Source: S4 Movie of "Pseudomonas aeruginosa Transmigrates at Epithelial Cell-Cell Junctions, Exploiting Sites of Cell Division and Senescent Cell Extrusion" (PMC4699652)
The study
The authors add the bacterium P. aeruginosa to confluent layers of cultured epithelial cells and use live 3D microscopy to study how the bacteria interact with the layer and whether, where and how they cross it.

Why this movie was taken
It is one of the recordings made to look closely at cell-cell junctions during infection. The cells are MDCK, a polarized epithelial line, expressing E-cadherin fused to GFP (green, marks cell-cell junctions). Nuclei are labelled with Hoechst (blue). The bacteria are strain CHA, with no mutation in the factors studied, expressing mCherry (red). Spinning-disk confocal, 40 planes 0.4 µm apart, one stack every 15 min. The large lower panel is the layer seen face on (x,y); the narrow strip above is a side view (x,z). The printed clock is in hours:minutes and runs from 00:00 to 06:15. There is no scale bar in the frames.

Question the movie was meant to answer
What do the E-cadherin-labelled junctions and the cells look like over time in an infected layer, and where are the bacteria relative to them?

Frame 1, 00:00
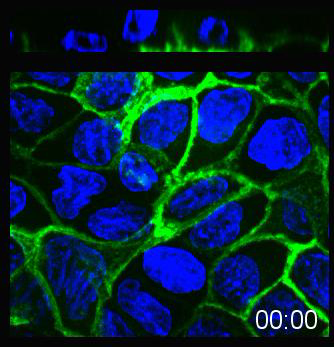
This is a confluent MDCK layer, a barrier whose strength depends on its cell-cell contacts. E-cadherin on each cell binds E-cadherin on its neighbour and, through catenins, couples to both actin cytoskeletons, holding the lateral membranes together; tight junctions nearer the apex, unlabelled here, seal the gap. The layer must stay closed while cells divide or are expelled, so its junctions are continually remodelled. P. aeruginosa CHA, known from other work to inject toxins that disturb host actin, will test whether bacteria get past these contacts, and where.

Most borders look intact: E-cadherin-GFP traces continuous lines around closely packed cells. Its level varies, probably through unequal reporter expression or contacts slanting through this plane, which lies low in the stack. One central cell is the exception. Its own outline is dim and punctate, and towards the large neighbour with two nuclei it has no continuous E-cadherin line at this height. Its nucleus sits higher than its neighbours' and is cut off by the top of the stack, so the small profile seen face on is only its lower part and does not show a shrunken nucleus. The cell may be loosely attached or leaving the layer, though one time point cannot show that. Most other nuclei look like interphase nuclei. No mCherry bacteria are evident, so this is effectively the baseline.

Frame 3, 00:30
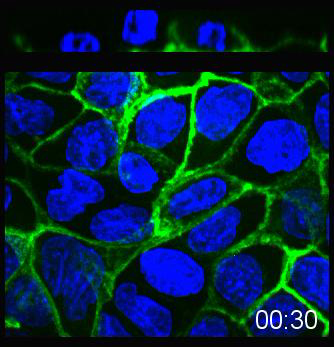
The barrier is holding elsewhere, with every cell keeping its neighbours, but the raised central cell still lacks a clear E-cadherin line on the side facing the cell with two nuclei. The bright E-cadherin puncta seen across it at 00:00 have faded, leaving a dim arc against the upper neighbour. Some cadherin may have been internalised, but the nuclei in the side view all sit slightly lower, so a small focus shift cutting the same contacts at another height could explain much of this. The same shift could account for the narrowing of the broad E-cadherin band along the upper central cells and for the straighter border running from it toward the elongated cell, although actomyosin tension could also pull lateral membranes upright.

The central cell has not left the layer. Its nucleus remains raised, and its chromatin looks brighter and more uniform; other nuclei, including the elongated cell's, brighten too, which favours the change in optical section over early condensation. Extrusion therefore remains only a possibility. No bacteria are discernible at the junctions, so these modest changes cannot be tied to infection.

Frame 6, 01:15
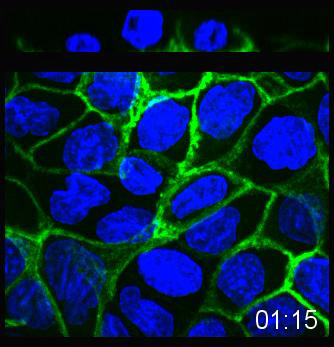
The layer keeps its cells together, but some lateral contacts are being remodelled. The border between the two large upper-central cells, a fairly smooth line at 00:30, gradually thickens along its lower half and gains a ragged edge, and the band of E-cadherin above it becomes thinner and knobbly. Borders farther away stay smooth, so a shift in focus alone is a poor explanation. The paired membranes are probably folding or pushing small actin-driven protrusions into one another, which happens in resting MDCK layers too. E-cadherin still spans these contacts, so they are changing shape rather than opening.

The raised central cell remains in place, still with no E-cadherin line between it and the cell with two nuclei at this height. A small bright E-cadherin dot appears beside it by 01:00, near the elongated cell, perhaps internalised cadherin or a shed piece of membrane. Its nucleus is still raised, with its lower edge slightly deeper in the side view at 01:15, and it has not shrunk or fragmented, which gives no support to progressive extrusion. No bacteria are discernible, so a local effect of infection cannot be shown.

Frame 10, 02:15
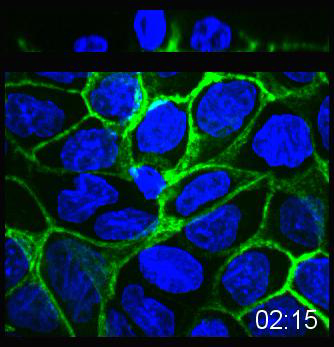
The raised central cell, stable for most of this hour, abruptly begins to collapse. Between 02:00 and 02:15 its nucleus loses about 30% of its face-on area and narrows by a quarter in the side view, its chromatin becomes more uniform, and it shifts toward the contact with the elongated cell. Such fast compaction suggests dying-cell pyknosis or squeezing by neighbours; entry into mitosis fits less well. The nucleus has not risen, and its lower edge lies about 1-2 µm deeper, so the cell is still in the layer.

The neighbours change with it: E-cadherin intensifies beside the compact nucleus, and borders from both sides sharpen and end against it, with the nucleus itself occupying the gap between them. In other epithelia, a departing cell and its neighbours assemble contractile actomyosin, drawing the junctions inward so that the layer stays sealed; that is probably starting here, but actin is unlabelled. Distant borders barely change and no mCherry bacteria are discernible at this site, so infection cannot be called the trigger.

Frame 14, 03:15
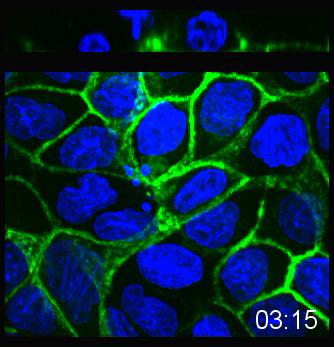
The central cell is dying in a way that looks apoptotic, and its neighbours close the space it leaves. By 02:30 its compact nucleus has broken into rounded pieces, as expected when chromatin condenses and the nuclear envelope is dismantled. This favours the pyknosis suggested at 02:15 over simple squeezing. In the side view some DNA sits at the top of the stack as a wedge tapering downward, then, by 03:00-03:15, as a broad mass with a stalk below, probably material leaving apically. Other fragments stay among the neighbours, and one round piece lies well inside the outline of the cell with two nuclei, so it may have been engulfed.

The gap in E-cadherin on that side, still open at 02:45, is bridged at 03:00: the border between the upper neighbour and the cell with two nuclei now runs unbroken to the elongated cell beneath the remnant. In the side view E-cadherin changes from an upright streak to a lower, broader accumulation. The ragged border above straightens, probably under renewed tension. The elongated cell's end next to the fragments stays diffuse and patchy at 03:15, so a complete seal is not demonstrated. Distant contacts persist. No bacteria are discernible here, so the trigger remains unknown.

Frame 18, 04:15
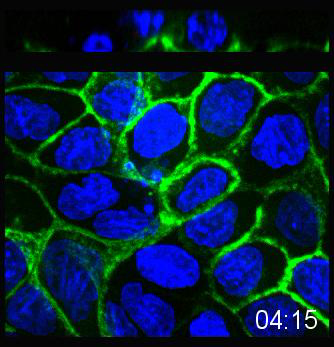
The elongated cell is rebuilding its contact on the side where its neighbour died, which is how a layer stays closed after losing a cell. Its diffuse border there gathers into a thin E-cadherin line by 03:45 and is nearly continuous around the cell by 04:15. New cadherin pairing with the cell across the gap, supported by actin, is the likely basis. This favours remodelling over lasting local weakening, although a seal would need a tight-junction marker or a leak test. The adjoining new contact, where the upper neighbour and the cell with two nuclei meet the elongated cell, goes the other way: its weakest point dims by about 40% from 03:45 to 04:15 without being interrupted.

The dead cell has not been cleared: fragments line the contact between these two cells, one remains inside the outline of the cell with two nuclei, and the raised DNA becomes broader and two-lobed above a peak of E-cadherin, consistent with neighbours closing beneath it.

Between 04:00 and 04:15, the elongated cell's far, pointed end rounds off while the adjoining border fades, so tension there may have fallen. Distant borders hold. A few faint mCherry flecks above the layer at 03:45-04:00 are probably bacteria passing in the medium; none is clearly resolved at these contacts.

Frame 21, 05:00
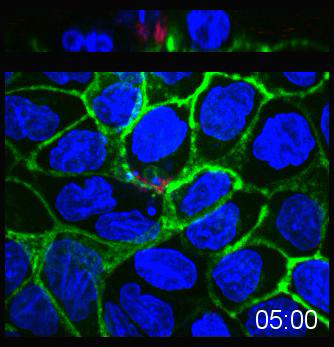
Bacteria have now reached the weak point left by the dead cell. A trace of mCherry beside the remnant at 04:30 becomes clearer at 04:45 and distinct by 05:00, concentrated among the DNA fragments where the elongated cell meets its neighbours, while other contacts show no comparable signal. In the side view it lies below the raised remnant and just above or beside the E-cadherin peak, so the bacteria are at the level of the layer, but crossing is not shown. By 05:00 streaks of mCherry also lie above the layer, as expected of swimming bacteria. Nuclear collapse preceded the first trace by over two hours, so the death probably created the niche, although unseen bacteria could have acted earlier. In other MDCK work, P. aeruginosa adheres to extruded apoptotic cells and apoptotic bodies, which neighbours can engulf (PMC5158079). The remnant may be such a landing site, and a ring of E-cadherin beside a fragment at the upper neighbour's tip from 04:45 may mark an engulfed body.

The contacts beneath the bacteria are thinning. E-cadherin where the three neighbours meet continues the decline that began before bacteria were resolved there, and the elongated cell's border facing the fragments is patchier by 05:00. The repair looks less secure. Distant junctions persist, arguing against general barrier collapse.

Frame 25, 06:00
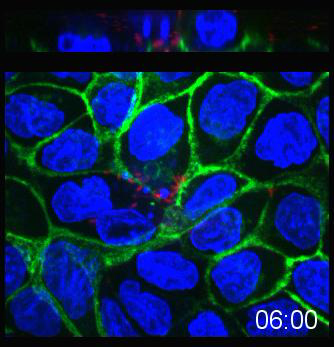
Bacteria penetrate at the dead cell's site as the junction there opens, then spread sideways within the layer. Between 05:00 and 05:15 the mCherry cluster enlarges and its centre drops by roughly 3-4 µm, reaching the bottom of the side view. E-cadherin at the meeting point weakens further at 05:15, and by 05:30 the border between the upper neighbour and the cell with two nuclei stops short of the elongated cell, with bacteria and a DNA fragment in the gap. The bacteria may be prising open a weak contact or exploiting one that was already failing; the two coincide too closely to tell.

By 05:45-06:00 rods lie along the elongated cell's border and inside the outline of the cell with two nuclei. They are in focus in the plane that cuts those nuclei, so they are beside them, inside the cell or in a pocket of its membrane, rather than clearly beneath it; the bottom of the stack also cuts through nuclei, so it is not the cell base. Arrival, division and surface motility, such as the pilus-driven twitching known in this species, could all contribute.

The elongated cell's end becomes a diffuse E-cadherin patch beside a sharp border, while its far end tapers again. The lower of the two nuclei gains dark hollows by 06:00, perhaps from deformation. Distant borders persist, but at 06:00 mCherry also sits at layer height at one remote contact.

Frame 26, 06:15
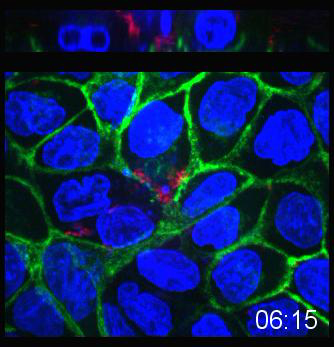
Bacteria are spreading farther through the layer from the dead cell's site, where the E-cadherin gap remains open, and more may be following from above. Along the borders meeting there, mCherry gathers into clumps around the remaining DNA fragment. In the side view it now also forms a slanting streak from the top of the stack down to the upper part of the layer, near the low cluster, consistent with a route through this spot, although it is seen in this frame only. A separate new group lies beyond the binucleate cell's nuclei, next to its far border. That border is still continuous, and the group is in the plane that cuts the nuclei, so passage within the cell or along a pocket of its membrane fits better than opening of that junction.

The binucleate cell itself now changes: both nuclei become taller, their tops about 3 µm higher in the side view, the lower one rounds up and loses its hollows, and the upper one becomes folded and hollow. Neighbouring structures do not shift by as much, so this is swelling or rounding rather than focus. Loss of actin support through injected toxins is a plausible cause, but no actin or toxin reporter is present. Distant E-cadherin contacts persist to the end, supporting a local breach rather than general junction collapse.

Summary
An epithelium stays closed because E-cadherin contacts, coupled to actin, can be rebuilt while cells are lost. From the start most of this MDCK layer had continuous borders, but one raised central cell had no clear E-cadherin line against its binucleate neighbour in the plane shown. At 02:15 that cell collapsed; its nucleus fragmented by 02:30, in a way that looked apoptotic, and by 03:15 some DNA sat high above the layer, consistent with apical extrusion. Neighbours bridged the gap with E-cadherin at 03:00, and the elongated cell's border was nearly continuous by 04:15, but the contact where three neighbours meet was already thinning.

P. aeruginosa appeared there as a trace at 04:30 and distinctly by 05:00. At 05:15 the cluster dropped deeper, and by 05:30 the E-cadherin line was interrupted there. Bacteria then spread along nearby borders and, by 06:15, to the far side of the binucleate cell, whose nuclei swelled or rounded. Most distant junctions persisted. The likely sequence is cell loss, incomplete repair, colonisation of the remnant, then local penetration. Other work describes infiltration where E-cadherin is transiently lost during expulsion of senescent cells (PMC5770805).

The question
E-cadherin borders persist across most of the layer from 00:00 to 06:15. The exception is the dying cell's site: contact missing (00:00-02:45), bridged (03:00), weakening (04:15-05:15), open (05:30-06:15). Bacteria sit among that cell's remains above the weakening contact (04:45-05:00), then deeper (05:15) and laterally (05:45-06:15). This supports entry at a site of cell loss rather than general junction collapse. Lateral bacteria lie at nuclear height within the binucleate cell's outline; whether they are inside it or in a membrane pocket is unresolved, and the basal surface is unmarked. It is one site sampled every 15 min, without an uninfected control, so the cause of death is unresolved.

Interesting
1. The cell that died was raised and poorly outlined by E-cadherin from 00:00, hours before bacteria were resolved. It may have been primed for extrusion, giving bacteria an opening they did not make. Confidence is moderate for the order, low for the cause. Inducing single-cell apoptosis by laser before adding bacteria, with a caspase reporter, would test this.

2. The repaired contact began thinning by 04:15, just before the first mCherry trace at 04:30. Either repair failed or undetected bacteria acted first. DNA fragments also stayed for over three hours, one inside a neighbour's outline, and a ring of E-cadherin formed beside another, suggesting partial engulfment. Faster imaging with a tight-junction marker, labelled phosphatidylserine and an uninfected extrusion control would separate these.

3. The binucleate cell's nuclei became about 3 µm taller at 06:15, with the upper one folded and hollow, as bacteria spread inside its outline. T3SS toxins are injected through basolateral membrane in other work (PMC5770805), so actin loss after entry is plausible. Confidence is low: it is the last frame, and hollow nuclear profiles were present at 00:00. Actin and lamin imaging, with wild-type and toxin-deficient strains, could test it.

